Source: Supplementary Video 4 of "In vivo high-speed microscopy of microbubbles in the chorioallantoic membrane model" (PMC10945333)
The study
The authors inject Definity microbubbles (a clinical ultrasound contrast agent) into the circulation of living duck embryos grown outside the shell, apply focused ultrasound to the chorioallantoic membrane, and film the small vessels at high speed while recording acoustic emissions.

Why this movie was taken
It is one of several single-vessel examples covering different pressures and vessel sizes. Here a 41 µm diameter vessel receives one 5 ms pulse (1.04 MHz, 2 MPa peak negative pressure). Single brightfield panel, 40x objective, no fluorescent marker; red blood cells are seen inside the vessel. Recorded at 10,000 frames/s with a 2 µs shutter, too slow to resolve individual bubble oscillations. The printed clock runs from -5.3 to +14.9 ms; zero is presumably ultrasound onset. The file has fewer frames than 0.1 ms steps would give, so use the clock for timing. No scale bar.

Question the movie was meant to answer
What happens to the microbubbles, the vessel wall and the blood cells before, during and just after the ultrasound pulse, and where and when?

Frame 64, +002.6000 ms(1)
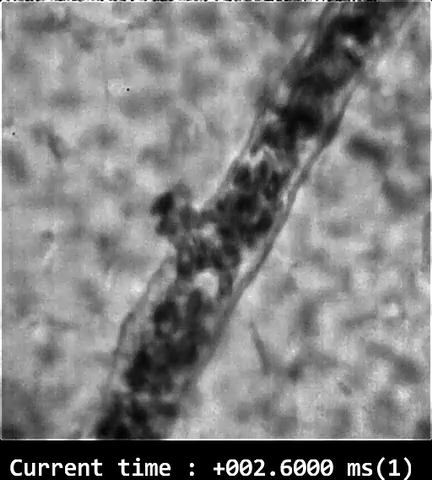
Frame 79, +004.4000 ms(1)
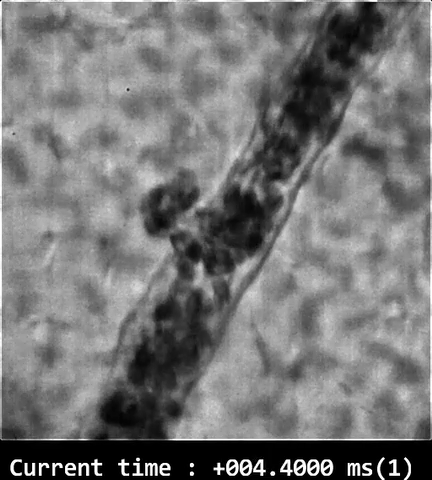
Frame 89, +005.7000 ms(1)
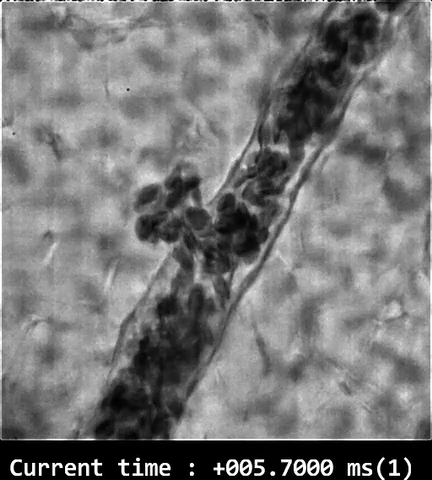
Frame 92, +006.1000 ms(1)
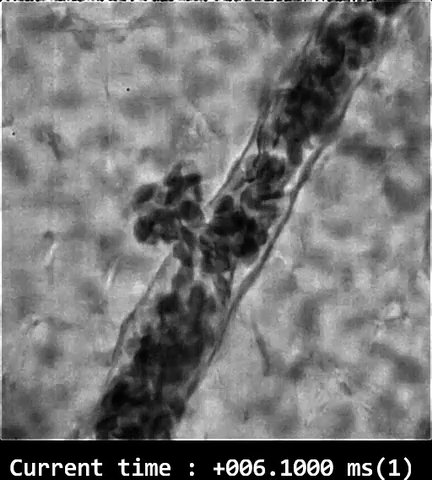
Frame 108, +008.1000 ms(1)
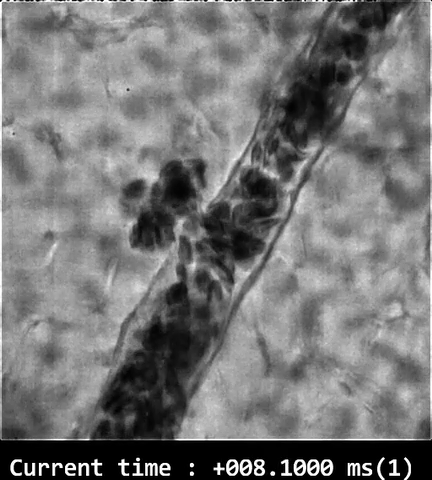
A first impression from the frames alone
Flow toward the breach shows no obvious step when the ultrasound ends. Seen: focus recovers abruptly between 4.9 and 5.1 ms, marking the likely pulse end. Cells above approach at about 0.006-0.010 m/s before it and about 0.005-0.007 m/s after it, and the lower column keeps rising. Established: in a lumen this narrow, viscous motion should die well within a millisecond when a force stops. Inference: by the late pulse, acoustic streaming contributes little and stored elastic or vascular pressure drives the leak. If so, a much shorter pulse might cause the same bleed.

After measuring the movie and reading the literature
Bleeding flow persists as ultrasound ends, with jolt
In one torn vessel, blood kept converging on the tear at about the same rate when the ultrasound ended, but blood on both sides of the tear was briefly shifted the same way along the vessel, so the end of the pulse was not without a mark.

Tests that could not be run come first. Whether a shorter pulse would cause the same bleed is untested, since every exposure is 5 ms. Pressure and tissue recoil were not measured. Only one persistently bleeding vessel offers two trackable arms.

After the bubble tears this 41 um vessel, blood reaches the hole from above and, after about 3 ms, from below. The pulse end is fixed to one frame by returning focus. Averaged over about a millisecond each side, the reader's statement holds: 12.8 then 12.9 px/ms above, 4.3 then 4.2 below. Frame by frame it does not. Both columns shift the same way along the vessel, so the upper runs faster toward the hole and the lower slower. With a smooth trend removed the steps are -3.35 and -3.51 px/ms, outside all placebo times, fading by about 5.7 ms. The evidence is not uniform: without the trend the lower step lies inside the placebo range, the upper at its edge, and only the shared part over two or three pairs falls outside. Placebo times also come from the quieter, sharper images after the pulse.

The difference between the columns, a proxy for blood entering the hole, is 17.1 px/ms before and 17.0 after, step -0.2+-1.0. The leaked patch grows similarly across 5 ms, though faster at 8-11 ms, and convergence falls to 14.5 by 13-15 ms. Since a sound-driven flow should stop within a frame (established), this vessel's late leak is probably not powered by ultrasound (80%, inferred). A contribution below about 15% is not excluded.

The unchanged difference holds in 1 of 3 comparable movies. In S3 and S5 the difference between arms rose at pulse end; in none did it fall. The shared jump is clear in 2 of 6 movies (this one and S3), small in S2 and S14, absent in S1 and S5; in S14 it persists instead of fading. Tissue recoil is my first guess for its cause (40%), and a refocusing artefact remains possible (30%): S5's crossing frame shows both arms jumping together, and bubble-free gel in PMC7605868 did not move.

The paper already maps this vessel at 4.5 and 9 ms with convergence persisting, reports leakage lasting minutes, and suggests 1 ms pulses may suffice. Laser-torn arterioles bleed without ultrasound. What remains new is small: a fine-grained test across shut-off in one bleeding vessel, and a brief shared jump of unproven cause.

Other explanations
Streaming sustains the inflow (the paper speaks of a 'persistent streaming pattern'): against, no drop in convergence at 5 ms, and the bubble is seen leaving the lumen by 0.2-0.3 ms. 10%; a minor part (under 15% of the flow) is not excluded.
Refocusing artefact makes the common jump: for, same instant, and in S5 the crossing pair alone shows a spurious-looking jump of both arms (+3.3, +7.0 px/ms). Against, depth sampling should scale both arms alike, yet the upper rises and the lower falls; the shift lasts 0.3-0.5 ms with the crossing pair removed; far-field windows move less than 0.3 px. Wall features do not settle it: along-axis wall motion is poorly constrained by straight edges. 30%.
Direct ultrasound push along the vessel ends: 15%; predicts a lasting step, which S14 resembles but S4 and S3 do not.
Tracking noise: 15%; the untrended test is marginal, but two arms agree and S3 repeats it.

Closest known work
PMC10945333 (source, opened): nearest; PIV of the same vessel at 4.5 and 9 ms already shows persistent convergence. Left as new: the 0.1 ms test across pulse end, and the brief common jump. PMC3197572 (opened): laser-ruptured mouse arterioles bleed with no ultrasound, RBC core 78 um within 3 s; same principle, different trigger and time scale. PMC9800738 (opened): 5 ms pulses in tumour vessels, leakage and reversal, inertial cavitation about 0.1 ms, 0.1 ms pulses 'worth exploring'; no flow test at pulse end. PMC7605868 (opened): bubble-indented gel wall relaxes over 1-2 ms after a 10 ms, 1 MHz pulse; no blood flow, and bubble-free gel showed no pulse-caused motion, which speaks against simple bubble-free recoil.

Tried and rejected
Assuming 0.1 ms per frame (clock drops every fifth step). Long untrended step windows, too blunt for a short kick. Vector maps of S3, S5, S14, superseded by arm series. The 2-3 ms average failed (tracks begin after 2.2 ms). A general claim that convergence never changes at pulse end: rejected, S3 and S5 rise. Dose or size dependence of the jump: not claimed, one movie per condition.

